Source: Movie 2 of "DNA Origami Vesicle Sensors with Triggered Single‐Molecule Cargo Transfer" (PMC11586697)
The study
The authors build rectangular DNA origami sensors, fixed to coated glass through biotin, with cholesterol anchors that capture synthetic lipid (DOPC) vesicles. A DNA strand carrying the dye ATTO647N serves as FRET acceptor and as cargo; the donor dye ATTO542 sits on the origami. There are no cells.

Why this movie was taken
It belongs to the cargo-transfer tests. A displacer strand is added to detach the cargo strand from the origami by strand displacement. In this version the displacer carries two cholesterols instead of one (added at 1 nM). Imaging is single-molecule TIRF. Only magenta is visible; in the paper's images this is the ATTO647N (acceptor, cargo) signal, and no donor colour is apparent here. One panel, 100 frames, frame interval not stated. Dyes can photobleach during imaging. Scale bar 5 µm, field about 24 µm wide.

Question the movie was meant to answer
After the displacer is added, how do the cargo dye spots behave over time, in position and in presence?

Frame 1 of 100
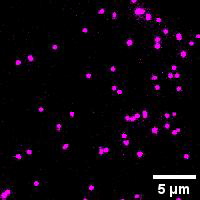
Each DNA origami is a flat rectangle held to the coated glass by biotin, with cholesterols that insert into a DOPC bilayer and capture a vesicle. The origami carries the donor ATTO542 and hybridizes a cargo strand bearing ATTO647N, so donor-acceptor distance can report on the vesicle. The experiment asks what happens when a displacer strand pairs with the cargo strand and releases it from the origami. In principle, the displacer's two cholesterols should anchor the freed duplex in the vesicle membrane more firmly than one would. Retained cargo would then stay at its sensor's site, since a small vesicle is probably below the optical resolution, while cargo lost to solution would vanish.

At this first frame roughly fifty to sixty cargo sites are lit and well separated, as expected for sparsely immobilized sensors. Most are compact, diffraction-limited spots, consistent with single sensors; the few larger, brighter ones, and the touching groups, are probably neighbouring or clustered origami. One frame cannot show whether a cargo strand is still on its origami or already in a membrane, because both positions look the same here and no donor signal is visible. Later disappearance could mean release or photobleaching, and if the dye is excited through FRET, transfer itself could dim it.

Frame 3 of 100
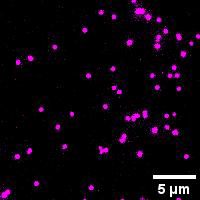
The cargo dyes are behaving as two populations. Most sites hold position and stay lit, as expected for ATTO647N on biotin-fixed origami, or in a vesicle held there. A minority wander. In the close pair near the centre, the lower spot moves about half a micrometre toward its partner over two steps until the two merge, and an isolated neighbour shifts roughly 0.3 µm.

Such displacements exceed the roughly 100 nm size of a rectangular origami, so the movers are probably carriers no longer firmly fixed: vesicles bearing transferred cargo, or weakly tethered origami. I earlier said retained cargo should stay at its site, but that holds only while its vesicle remains captured there.

One bright spot appears at a previously dark place left of the central chain in the latest frame. A vesicle or released duplex may have landed there from solution, or a dye recovered from a dark state. Widespread cargo loss is not seen, and whether transfer has begun remains open.

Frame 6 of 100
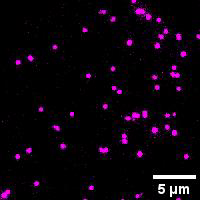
Most cargo dyes remain bound at fixed sites, while the mobile minority, perhaps ten, wanders locally rather than escaping. Near the right edge of the central field, one member of a close pair moves away from its partner and back again, shifting about 0.3 µm. The overlapping pair below the central chain separates again, so my earlier "merge" was probably only optical overlap, not vesicle fusion. Several movers look stretched in single frames, which suggests motion during the exposure.

Back-and-forth motion of 0.3-0.5 µm is more than a short DNA tether would allow. These carriers are probably weakly held vesicles hopping between surface contacts, or cholesterol-anchored cargo diffusing within a larger membrane or lipid patch; loosely attached origami would look similar.

One small cargo spot near the upper right vanishes in a single step after frame 3 and stays dark, consistent with loss to solution, carrier detachment or bleaching. Such losses remain rare, so there is still no clear sign of displacement across the field.

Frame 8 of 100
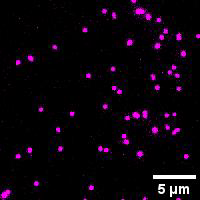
No cargo is visibly lost in this interval: every spot present at frame 6 can still be matched, so the dyes are changing place rather than leaving or bleaching. That fits cargo held on a carrier at the surface, but it does not yet show that the displacer has acted.

The mobile minority moves in jumps. A spot in the lower left shifts about 0.4 µm in one step and then stays put, and one at the bottom edge jumps roughly 0.7 µm after a step at rest, beyond the earlier range. Near the right side, the wandering partner of a close pair moves away again, by about 0.4 µm.

Below the right end of the central chain, a spot that looked compact at frame 6 is two-lobed at frame 8, as it was in frame 1. Its signal is about twice that of a compact neighbour, so two carriers probably sit there, one close to the other, and their overlap hides or reveals the pair as one of them moves. The mobile carriers are still probably weakly held vesicles or loose origami.

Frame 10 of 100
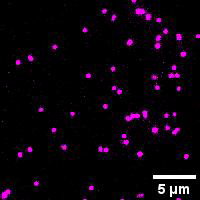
The cargo dyes again change place without any clear loss: I can match every distinct spot from frame 8, so cargo is neither being visibly released to solution nor bleaching widely. Most carriers stay fixed while the mobile minority keeps stepping. In the lower left, one carrier stretches at frame 9 and then sits about 0.5 µm to one side, while the carrier below it shifts roughly 0.4 µm the opposite way. Neighbours moving in opposite directions rule out stage drift or flow as the main cause.

At the bottom edge, a carrier becomes a dim streak nearly 1 µm long, probably its path during one exposure. Such smearing suits short slides along the coating as well as hops.

The two-lobed spot below the right end of the central chain resolves into two separate spots at frame 9, which supports two carriers sharing that place, at least one of them mobile. Loosely held vesicles or origami still fit, and displacement remains unproven.

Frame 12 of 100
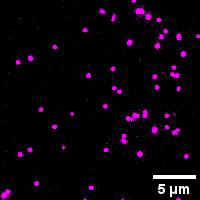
Cargo signal is now being lost at a few sites, the first clear losses since the one after frame 3. In the close pair at lower centre, one spot disappears in a single step by frame 11 and stays dark while its partner remains. This could be one dye bleaching or entering a dark state, one cargo strand released to solution, or its carrier detaching.

To the left of that pair, a spot fades over both steps without moving, which suits several dyes lost in turn, a vesicle lifting out of the evanescent field, or falling FRET. A small spot right of the central chain also nearly vanishes. Steady neighbours argue against a focus or illumination change.

The streaking carrier slips across the bottom edge, so its absence is not cargo loss. Elsewhere carriers still step 0.3-0.4 µm, one near the top moving out and back. Most cargo stays in place; these few losses do not prove displacement.

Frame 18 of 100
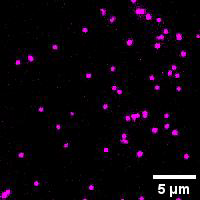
The cargo dyes mostly stay on their carriers, which keep shuffling over the surface, but several sites give up all or part of their signal. In the lower-left pair, one spot vanishes in a single step by frame 16 while its partner stays lit. That abruptness suits one dye bleaching, a cargo strand released to solution or a carrier detaching. The site lost by frame 11 is still dark, making a brief dark state less likely there.

Elsewhere only part of the signal goes. The spot left of the lower-centre pair wanders a few tenths of a micrometre, but keeps only about half its early signal even when compact at frame 18. Losing one of two ATTO647N dyes would do this, with motion during the exposure adding to the dimming. A bright fixed site below and right of the central chain drops by about a quarter at frame 13, and a small fixed left-hand site has fallen by about half since frame 10; because neither moves, dye loss or lower FRET is likelier than carrier motion.

A lower-left carrier also streaks at frame 17, then settles about 0.5 µm away, and a carrier reappears at the bottom edge, probably the one that slipped out. These excursions suit loosely held vesicles or origami, but do not show displacement.

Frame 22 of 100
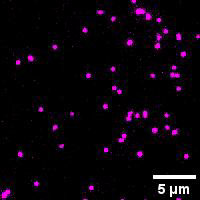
Cargo stays with its carriers, apart from one new loss: of the two sites between the central chain and the right-hand trio, the lower holds position through frame 21, then is dark at frame 22. A fixed spot going out in one step probably had one active dye, which bleached or blinked, or one cargo strand, released to solution or lost with its carrier. The neighbour over 1 µm away does not visibly brighten, so there is no sign that it caught the cargo.

The mobile carriers keep exploring small territories. In the central chain, one carrier leaves the middle spot, overlaps the left one, then appears above it, about 0.5 µm from its start, while both neighbours hold still. Below, a carrier swings from one side of its fixed partner to the other. A lower-left carrier smears, dims and recompacts about 0.6 µm away. Such confinement suits carriers held loosely by flexible or multiple contacts, but their identity and displacement remain unproven.

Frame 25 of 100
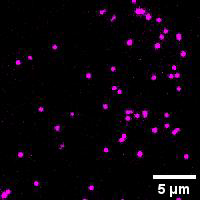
Cargo signal is lost at two more sites and partly lost at a third, while the remaining carriers keep moving locally. In the upper left, an isolated, stationary site goes dark in one step at frame 24. To its lower left, the larger spot of a pair abruptly becomes smaller and dimmer at frame 25 but stays within about 0.1 µm. A partial drop suits a site with more than one active ATTO647N, one of which bleached, blinked or left, though lower FRET or axial motion would also fit. The spot at the upper right edge dims at frame 24 and is gone at frame 25; it fades in place without moving outward first, so dye loss, blinking or lift-off is likelier than a slide out of the field.

Below the central chain, the swinging carrier moves about 0.5 µm around its fixed partner, then returns to its starting side by frame 25. Such repeat visits strengthen the case for local confinement. Losses remain scattered rather than synchronized, which single-dye bleaching or slow, random displacement could equally produce.

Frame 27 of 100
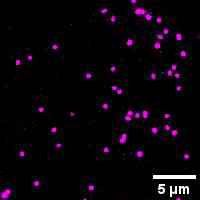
The cargo dyes keep their carriers lit through this interval: every distinct interior spot from frame 25 can still be matched, so the two full losses noted then have not grown into a wave of release. Scattered, infrequent loss fits either bleaching or slow displacement.

The mobile carriers keep shuffling. In the right-hand trio, one carrier smears into its neighbour at frame 26, then stands apart about 0.35 µm from its start. On the lower left, one carrier shifts roughly 0.4 µm by frame 26 and stays there, while the smeared carrier below it becomes more compact a similar distance away. Near the top, another moves out about 0.3 µm and back, again suggesting local confinement.

Right of lower centre, the two-lobed spot shortens at frame 26 and is compact by frame 27. Its two carriers, seen apart in frames 1 and 9, have probably swung into overlap, because the total signal falls by only about a quarter, less than losing one of two similar dyes would cause.

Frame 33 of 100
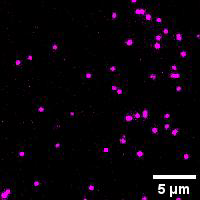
The cargo dyes are now going dark at several sites within about two frames, while most carriers stay lit. The compact site just up and left of the central chain vanishes in one step at frame 33; this is the spot that first lit up at frame 3, so it held position and brightness for thirty frames. That suits a carrier or duplex that landed and then bleached or left, or a sensor's dye with dark states at both ends. Below the chain, the fixed partner of the swinging carrier almost disappears at frame 33 while the swinger stays bright, so their signals come from separate dyes.

In the top pair, one carrier dims at frame 31 and is gone at 32. Its neighbour does not brighten, so overlap cannot hide the missing dye. A wandering lower-left carrier dims at frame 32 and leaves only faint specks, which could be motion, lift-off or dye loss. The chain's left pair probably only overlaps.

The spot at the upper right edge returns at its old position, though at about half its former signal, so its earlier absence was not permanent loss; another enters at the bottom edge. This small cluster of losses could be chance and does not establish displacement.

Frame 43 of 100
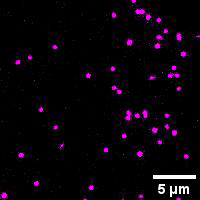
The cargo dyes are now showing that going dark need not mean leaving. The fixed partner below the central chain, nearly gone at frames 33 and 34, is bright again by frame 35, and the lower-left wanderer regains its signal; I was wrong to treat these as possible dye losses, since blinking or brief lift-off would reverse like this.

A new signal also appears, at frame 39, below the right end of the chain, and stays. Nothing was lit at that place before, so it is either a carrier or duplex landing from solution, or a sensor whose ATTO647N had been dark from the start. The site that went dark at frame 22 lies more than 6 µm away and remains dark.

Three other signals disappear and stay dark through frame 43: the swinging carrier at frame 37, one member of the bottom-left pair, which fades over frames 34 to 37, and a small left-hand spot by frame 40, already dimmed since about frame 12. Bleaching, cargo release or carrier loss remain possible.

The chain's left pair, previously overlapped, resolves as one carrier moves above the other, confirming that both kept their dyes. Most cargo remains in place.

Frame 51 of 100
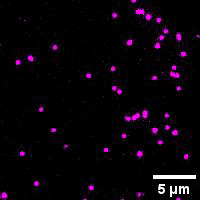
Cargo stays with its carriers throughout this interval: every distinct spot from frame 43 can still be matched, so there is no lasting loss to bleaching or release. Cargo is not leaving in a wave, though this does not show whether displacement has occurred.

One site regains signal. The larger spot of the upper-left pair, the one that dimmed at frame 25, brightens over frames 50 and 51 to its earlier level, and its centre moves about 0.1 µm back to where it was before the dimming. A second ATTO647N there, probably leaving a long dark state, best fits a return to the same place and brightness, making that partial loss blinking rather than release; a newly arrived duplex would have had to land very near the old position.

In the central chain, the mobile carrier circles its left neighbour and by frame 51 lies against the middle spot, about 0.8 µm from its frame 43 position, back where it started before frame 22. In the lower left, a carrier vanishes at frames 47 and 48, then reappears about 1 µm away. Fast motion or brief lift-off probably hid it, again suggesting a loose but local hold.

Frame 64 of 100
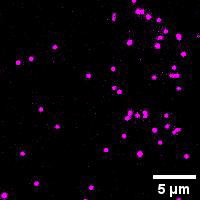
Most cargo is still being kept at the surface, and the few changes again look like dye switching or carrier motion, not a wave of release. The larger upper-left site, which regained brightness at frame 51, holds it through frame 61 and drops in one step at 62. The remaining signal is not the one that was left during the dim spell of frames 25–49: the two centres lie about 0.2 µm apart, on opposite sides of the full site. So two dyes share this place, and the one that went dark first is now the one still lit, while its partner has gone out. Their spacing exceeds a roughly 100 nm origami, so two neighbouring sensors, or carriers, are likelier than two cargo strands on one.

One clear signal loss occurs in the lower left: the smaller, already dim carrier is faint through frame 55 and dark from frame 57. Dye loss, release, lift-off or fast motion could explain it, and earlier signals here have returned. Its larger neighbour smears, then recompacts about 0.6 µm away.

In the central chain, the mobile carrier jumps about 0.8 µm back to its left neighbour by frame 53 and stays beside it. One carrier in the right-hand trio swings out and back, and the isolated top carrier shifts about 0.5 µm. Loosely held, confined carriers still fit; displacement remains unproven.

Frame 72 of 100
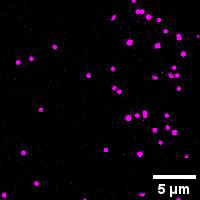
Four cargo sites go dark in this short interval, a denser cluster of losses than before. At frame 69, a stationary site near the bottom edge and the mobile carrier of a close pair at upper right both disappear in one step. The lower-left wanderer shifts, fades at frame 68 and is also gone by 69, so lift-off or fast motion may have hidden it. The fixed site below the central chain vanishes by frame 71; it recovered from an earlier dark spell, so this may not be permanent either. Steady neighbours argue against a focus change. Abrupt loss suits bleaching, blinking, cargo release or carrier detachment, and chance could explain the clustering.

The lower-right site dims by frame 67 without moving, perhaps through partial dye loss or reduced FRET.

The mobile carriers in the central chain and right-hand trio swing out and return beside their neighbours, so their local hold persists. A smeared carrier appears at the bottom edge by frame 67, probably drifting into view. Most cargo remains, and displacement is still unproven.

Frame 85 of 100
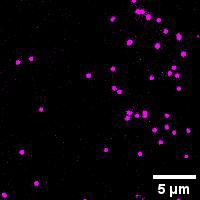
One cargo signal probably changes site here. In the lower-right cluster, a site holding two carriers shrinks by frame 74 as a faint signal appears about 1.5 µm away, in a previously dark place, and by frame 75 a compact spot is settled there and stays. The shared site loses about half its signal and the new spot carries a similar amount. The matched timing and brightness suggest that the second dye-bearing carrier left and re-landed, farther than the usual confined excursions. A carrier arriving from solution while a dye bleached would look similar, and strand displacement need not be involved.

Three other sites lose signal without moving. The isolated upper-left site is steady through frame 82, a trace at 83 and dark at 85. The bright site right of lower centre halves over frames 81 and 82 with its centre unchanged, suiting loss of one of two ATTO647N dyes held within one sensor or vesicle. The lower-centre site that lost its close partner at frame 11 dims by about a quarter at frames 74 and 75, too little for one of two equal dyes, so lower FRET or a change in the dye's state may explain it.

In the central chain, the mobile carrier crosses to the middle spot by frame 76, returns left by 83 and sits above its neighbour at 85. Such shuttling keeps a loose local hold likely for that carrier; most cargo remains in place.

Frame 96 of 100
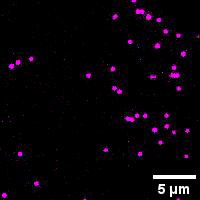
Several sites now keep part of their cargo signal, as expected where more than one ATTO647N dye shares an unresolved spot. The elongated site at the right end of the central chain becomes compact over frames 87 and 88, the large upper-central site shrinks by 94, and another near the upper right shrinks over 95 and 96; each keeps about half its signal. The remaining centre shifts by roughly 0.2, 0.1 and 0.15 µm, so at the chain's end and the upper right the two dyes probably sat about 0.3–0.4 µm apart, on neighbouring origami or carriers rather than on one sensor. Bleaching or blinking of one dye, release of one strand, or departure of one carrier would each leave such a remainder. The isolated left-hand site goes fully dark by frame 91 and stays so.

Signal also returns: a bright spot appears at frame 96 beside the left pair, about 0.9 µm from its nearer member, where nothing was lit before. A carrier or duplex landing from solution would do this, or a dye leaving a dark state that has lasted all movie.

In the central chain, the mobile carrier reaches toward the middle spot at 91, then overlaps its left neighbour, while one trio carrier settles against another. Most cargo remains, and this mix of losses and gains still cannot separate displacement from dye photophysics.

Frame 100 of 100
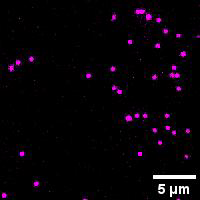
Cargo is still mostly retained as the movie ends, with a few more losses and the same local shuttling. The stationary lower-centre site, the survivor of the close pair broken at frame 11 and slightly dimmer since frame 75, goes dark in one step at frame 99. One last active dye bleaching or blinking would do this, as would release of its strand. The brighter site to its right, which halved at frames 81 and 82, stays lit to the end. A spot at the top edge also disappears, perhaps by leaving the field.

In the central chain, the mobile carrier lies between its neighbours at frames 97 and 98, nearer the middle spot at 99, then overlaps the left one at 100, a jump of about 0.4 µm. The signal that appeared beside the left pair at frame 96 stays lit but smears repeatedly, so its carrier is loosely held; this slightly favours recent landing over a fixed dye recovering.

Thirty-seven spots can be counted now, against 55 at the start, so about a third of the sites have been lost overall. Gradual, scattered loss shows that most cargo stays surface-bound, but not whether it sits on origami or in vesicle membranes; that needs the donor signal and a no-displacer control.

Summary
DNA origami sensors, held to coated glass by biotin, carry an ATTO647N-labelled cargo strand and capture DOPC vesicles through cholesterols. By design, a displacer frees the cargo strand as a duplex whose own cholesterols should anchor it in the vesicle. TIRF shows only ATTO647N near the glass. Cargo was lit at 55 countable spots in frame 1 and 37 in frame 100. Most sites held position to within about 0.03 µm, while perhaps ten carriers wandered within territories up to about 1.2 µm across from the first frames onward. These carriers are probably loosely held vesicles or origami.

Losses were scattered and often single-step (frames 11, 16, 22, 24, 32, 33, 99), with a small cluster at frames 69–70. Several other sites lost only about half their signal, as expected where two dyes share a spot. Some signals returned: a site nearly dark at frames 33–34 was bright by 35, and an upper-left site dimmed at 25 and recovered at 51. New spots appeared at frames 3, 39 and 96, and one signal probably changed site at frames 74–75. No release wave occurred.

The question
The movie partly answers the question. It clearly describes the cargo's behaviour: most cargo stays in place and lit, a minority moves locally, and about a third of sites are lost gradually, as frames 1, 27, 64 and 100 show. Local movement is clearest in the central chain (frames 22, 51, 53 and 97–100).

It does not show whether the displacer transferred cargo into vesicles. Cargo on origami and cargo in a vesicle held there look the same, and bleaching or blinking mimics release. Retention fits firm two-cholesterol anchoring, but also cargo that was never displaced. The paper's companion movie loses sites about as gradually (33 to 26 spots), but only about one of its thirty tracked carriers wanders, against roughly ten of fifty here. Because it is unclear which movie used which displacer, and neither is a no-displacer control, that contrast cannot be assigned to the cholesterols. The time of addition and frame interval are unknown. Donor signal, a no-displacer control and confirmed movie labels are needed.

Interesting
1. One carrier in the central chain shuttles between two neighbours, in jumps of up to about 0.8 µm, and keeps coming back. Its average displacement stops growing after about ten frames, as for a tethered or trapped object. It could be a vesicle alternately gripped by cholesterols on neighbouring sensors, a carrier on one long flexible tether, or origami on weak coating contacts. I am confident of the confined movement but not of the mechanism. Labelling membrane and origami separately, and varying cholesterol number and sensor density, would test it.

2. Going dark need not mean release. The upper-left site dims at frame 25, recovers its old place and brightness at 51, then loses its other dye at 62, about 0.2 µm away. The first step is probably a long ATTO647N dark state, though a new duplex landing nearby is possible, so disappearance may overcount release. I am fairly sure signals return, less sure why. Direct acceptor excitation, changed laser power or oxygen scavenger, and washing out free strands would separate these.

3. Cargo may change site: as one two-carrier site lost half its signal at frame 74, a spot of similar brightness appeared about 1.5 µm away and settled by 75. This could be a vesicle or duplex re-landing, but coincident bleaching and arrival is possible, and it is a single event. Faster two-colour tracking of vesicle and cargo would test it.

